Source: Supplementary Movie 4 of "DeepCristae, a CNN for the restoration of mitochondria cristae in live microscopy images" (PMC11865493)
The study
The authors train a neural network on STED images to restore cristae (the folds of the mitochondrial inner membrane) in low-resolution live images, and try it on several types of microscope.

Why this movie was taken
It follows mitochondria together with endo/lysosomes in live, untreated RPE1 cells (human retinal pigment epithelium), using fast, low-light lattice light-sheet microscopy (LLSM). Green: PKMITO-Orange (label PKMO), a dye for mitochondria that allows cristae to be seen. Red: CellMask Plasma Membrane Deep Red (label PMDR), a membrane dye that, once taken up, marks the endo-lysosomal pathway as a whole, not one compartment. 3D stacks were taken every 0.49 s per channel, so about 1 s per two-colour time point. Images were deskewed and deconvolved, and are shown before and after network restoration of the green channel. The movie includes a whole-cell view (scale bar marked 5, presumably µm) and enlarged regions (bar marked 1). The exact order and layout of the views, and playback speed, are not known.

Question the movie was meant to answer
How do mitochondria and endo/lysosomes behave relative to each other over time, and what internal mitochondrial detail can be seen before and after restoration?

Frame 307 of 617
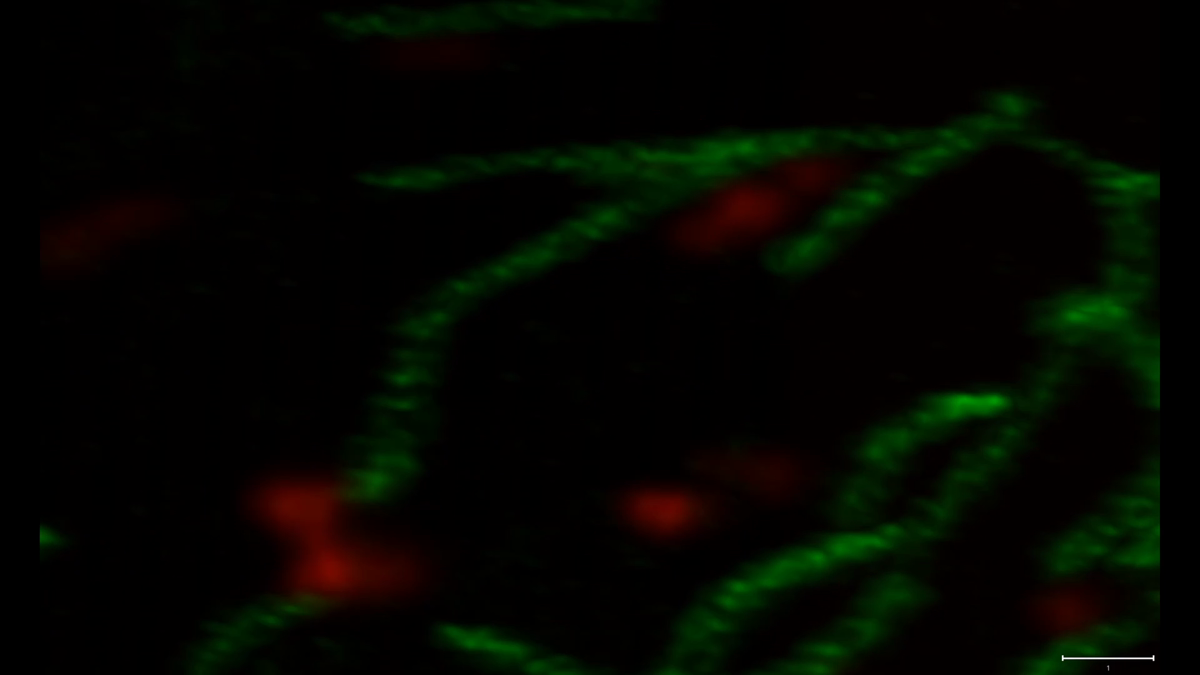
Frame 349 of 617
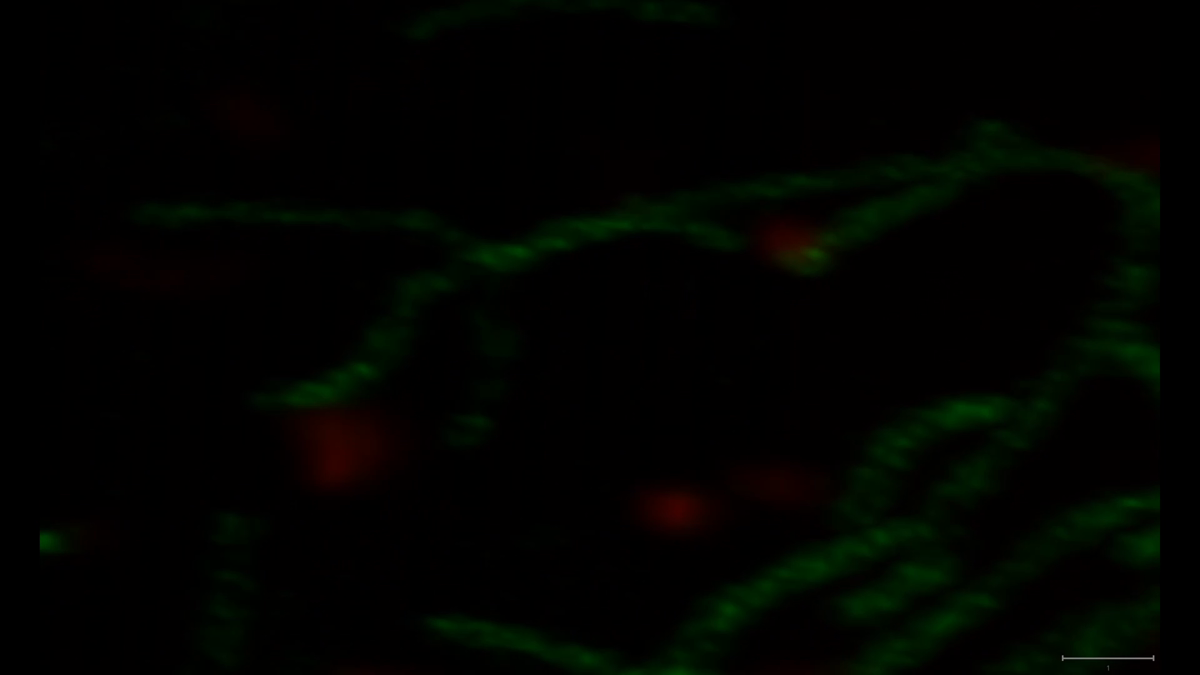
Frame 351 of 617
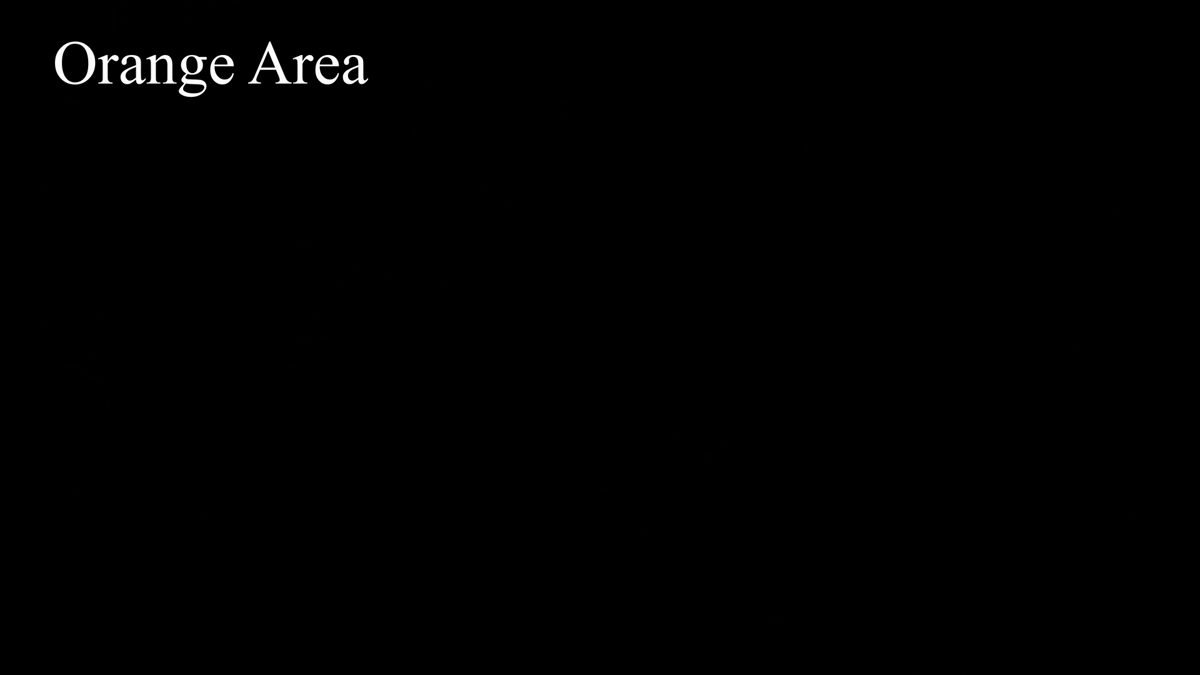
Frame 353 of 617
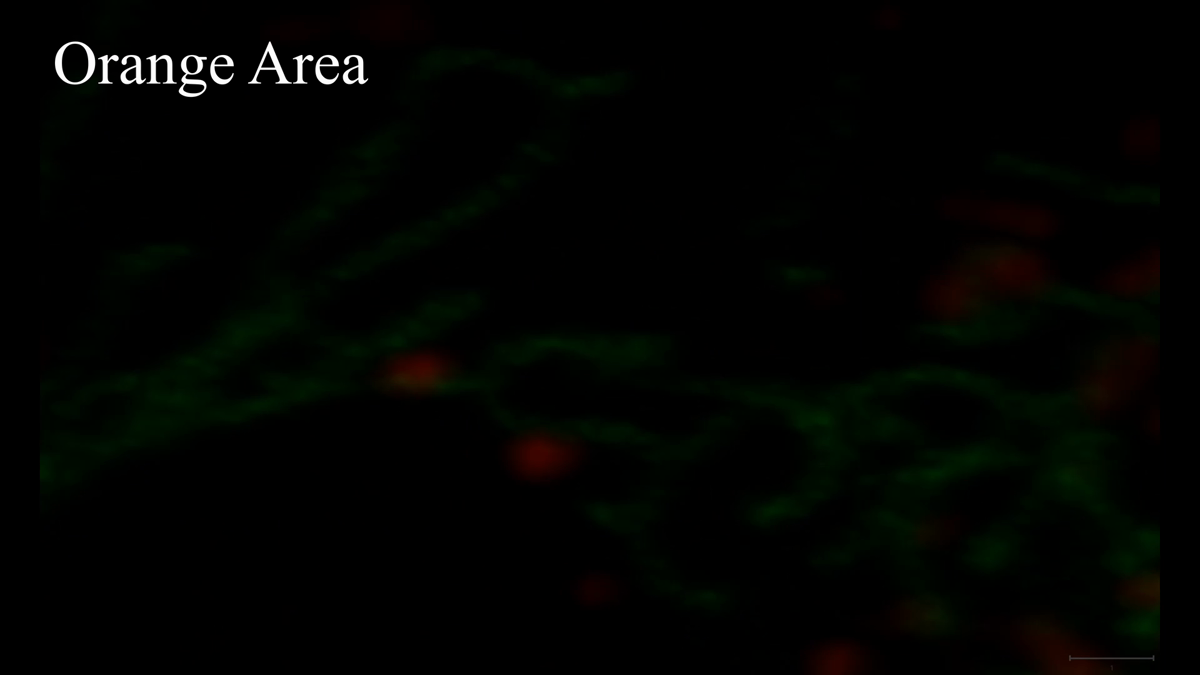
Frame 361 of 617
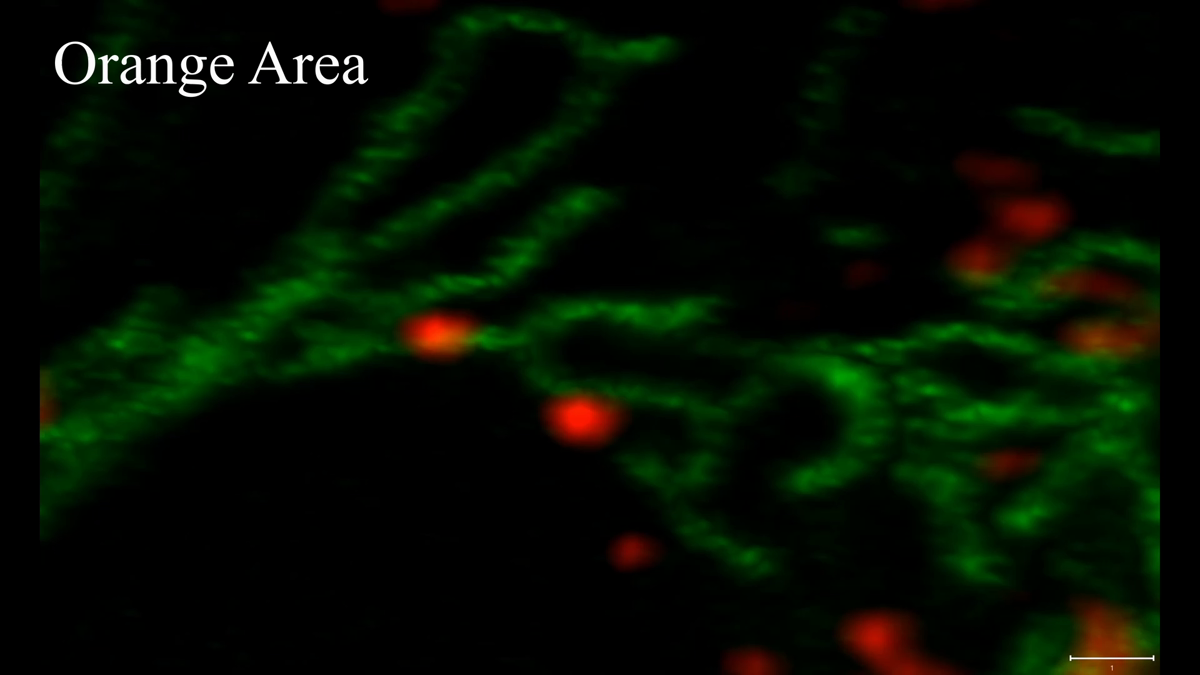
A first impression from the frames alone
The 'fused' mitochondrion ends as a four-armed X, with a spur that may be the old hairpin apex. Seen: before the labelled fusion, a hairpin with a pointed apex and a separate branch tip lie side by side (247-265). By 335 the joined structure has two arms on one side and two on the other, namely the branch and a short spur pointing at the branch's stub. The crossing point also slides along. Inference: fusion of one tip to a neighbour should give a line or a Y. If the spur is the hairpin apex, and the long free arm is either its second strand or the branch tip sliding past, the tubules may overlap or zip together without end-to-end fusion. Lateral fusion or a new branch would also give four arms. The earlier notes treated the lasting link as support for fusion and did not connect the spur to the apex.

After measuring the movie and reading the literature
Labelled mitochondrial fusion may be tubules sliding past
In the one event that this movie labels as mitochondrial fusion, the pointed bend of the folded mitochondrion and the free ends still seem to be there afterwards, so the pictures fit two overlapping tubules better than an end-to-end merger, although joining side by side cannot be excluded.

What cannot be tested comes first. This is one event in one cell, without depth or content-mixing data, so absence of fusion is not shown.

A folded mitochondrion lies beside a branch of the network. The movie labels their meeting "fusion"; the paper says "probably a fusion process". The reader noticed that the result is X-shaped and asked whether its short spur is the old fold.

The X is there, with a fifth, downward arm from frame 331 that the reader missed. The spur tip stands at 741 ± 5 px at 7 of 7 time points; the apex of the fold was last clearly seen at 735. The path from apex to the fold's far end was 5.5-5.8 µm before, and from spur tip to the same end 5.8-6.0 µm after. The spur is thus probably the old apex.

The branch tip was already 0.9 µm past the apex at frame 265. Removing the white label recovers a left end that moves from about 600 to 400 px over frames 275-301, joining the earlier branch track to the later free arm. A second, blunt end remains beside it, also in the paper's T113 panel. The two ends coincide near frame 279, so they could have swapped.

Several results go against a simple reading. Tip speed falls and rises again after contact, and a straight-line extrapolation was not robust. The spur seems to shorten towards the end, though its measured length depends on threshold. The lasting signal between tubules is stronger than in an earlier contact, at frames 199-229, which let go. That earlier release still shows that joined signal does not prove joined membranes. The branch path grows from about 3.4 to 9.7 µm, and the source of that length is unknown.

The only other labelled fusion, in Movie 2, also begins side by side with a spur but ends as one tubule. Its spur took as long to vanish as this movie lets us watch, so the contrast is suggestive only.

My reading is overlap or sliding past without end-to-end fusion, about 60%. Side-to-side fusion with a moving junction is about 22%, and an exchange of strands about 12%.

The nearest paper opened, PMC3486901, estimated that at least 80% of apparent four-way nodes in HeLa cells are overlay. Left as new is one tracked example. It cautions against one label; the paper's claims about restoration do not rest on it.

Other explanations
(a) Side-to-side or tip-to-side fusion followed by movement of the junction, about 22%. For: lasting and stronger link, a side bridge at frame 265, late shortening of the spur, and Movie 2, where a labelled fusion also starts side by side with a spur. Against: an arm goes on extending past the contact, and true four-way nodes were statistically insignificant in PMC3486901.

(b) Exchange: the branch joins strand B and the apex breaks, leaving the spur, about 12%. For: branch 3.4 + B 2.8-3.7 = 6.2-7.1 µm, near 7.4 µm at frame 317; equal spur-to-A length is also predicted by this rival. Against: 9.7 µm is reached later, and an extra blunt left end at 279-299 is left unexplained.

(c) Tip-to-tip fusion with a newly grown spur, about 4%. Against: the spur is first resolved at the old apex position.

(d) Restoration or deconvolution artefact, about 2%. Against: the position is coherent over 7 time points; the paper's panels before and after restoration show the same outlines to T113. The later frames have no pre-restoration view.

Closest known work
Nearest: PMC3486901 (opened). Same: apparent four-way mitochondrial nodes are mostly overlay, and real side-to-side fusion is rare. Differs: still confocal images of HeLa cells plus a model, no event followed in time. Left as new: one tracked example in RPE1 cells of an event labelled as fusion whose ends and bend persist.
PMC3359327 (opened): fusion followed by fission and other pairs, checked with photoactivatable GFP. Same: joining then parting. Differs: no sliding past or kept apex.
PMC10184899, MitoTNT (opened): 3D tracking in lattice light-sheet data with before-and-after fragment rules for fusion. It is the method needed here; it does not report this event.
PMC3981180 and PMC7478960: seen only as search results, not opened; contact without matrix exchange, and motor-driven tubulation.

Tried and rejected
Withdrawn from the first draft: 'tip slides on at unchanged speed' and 'the spur does not shrink'; a check contradicts both. The straight-line extrapolation is no longer used as evidence; the recovered track behind the text replaces it. Camera zoom or drift: rejected, the stub stays put. Repeated frames: only distinct updates used. Signal continuity as proof of joining: rejected, since the earlier contact released. Movie 2 as a clean contrast: weakened, because its spur took about 10-12 picture updates to vanish (577-601) while only about 7 time points of a resolved spur are available here. Automatic end counts and spur lengths: unreliable, only ends checked by eye were used. Down arm as strand B: not settled.

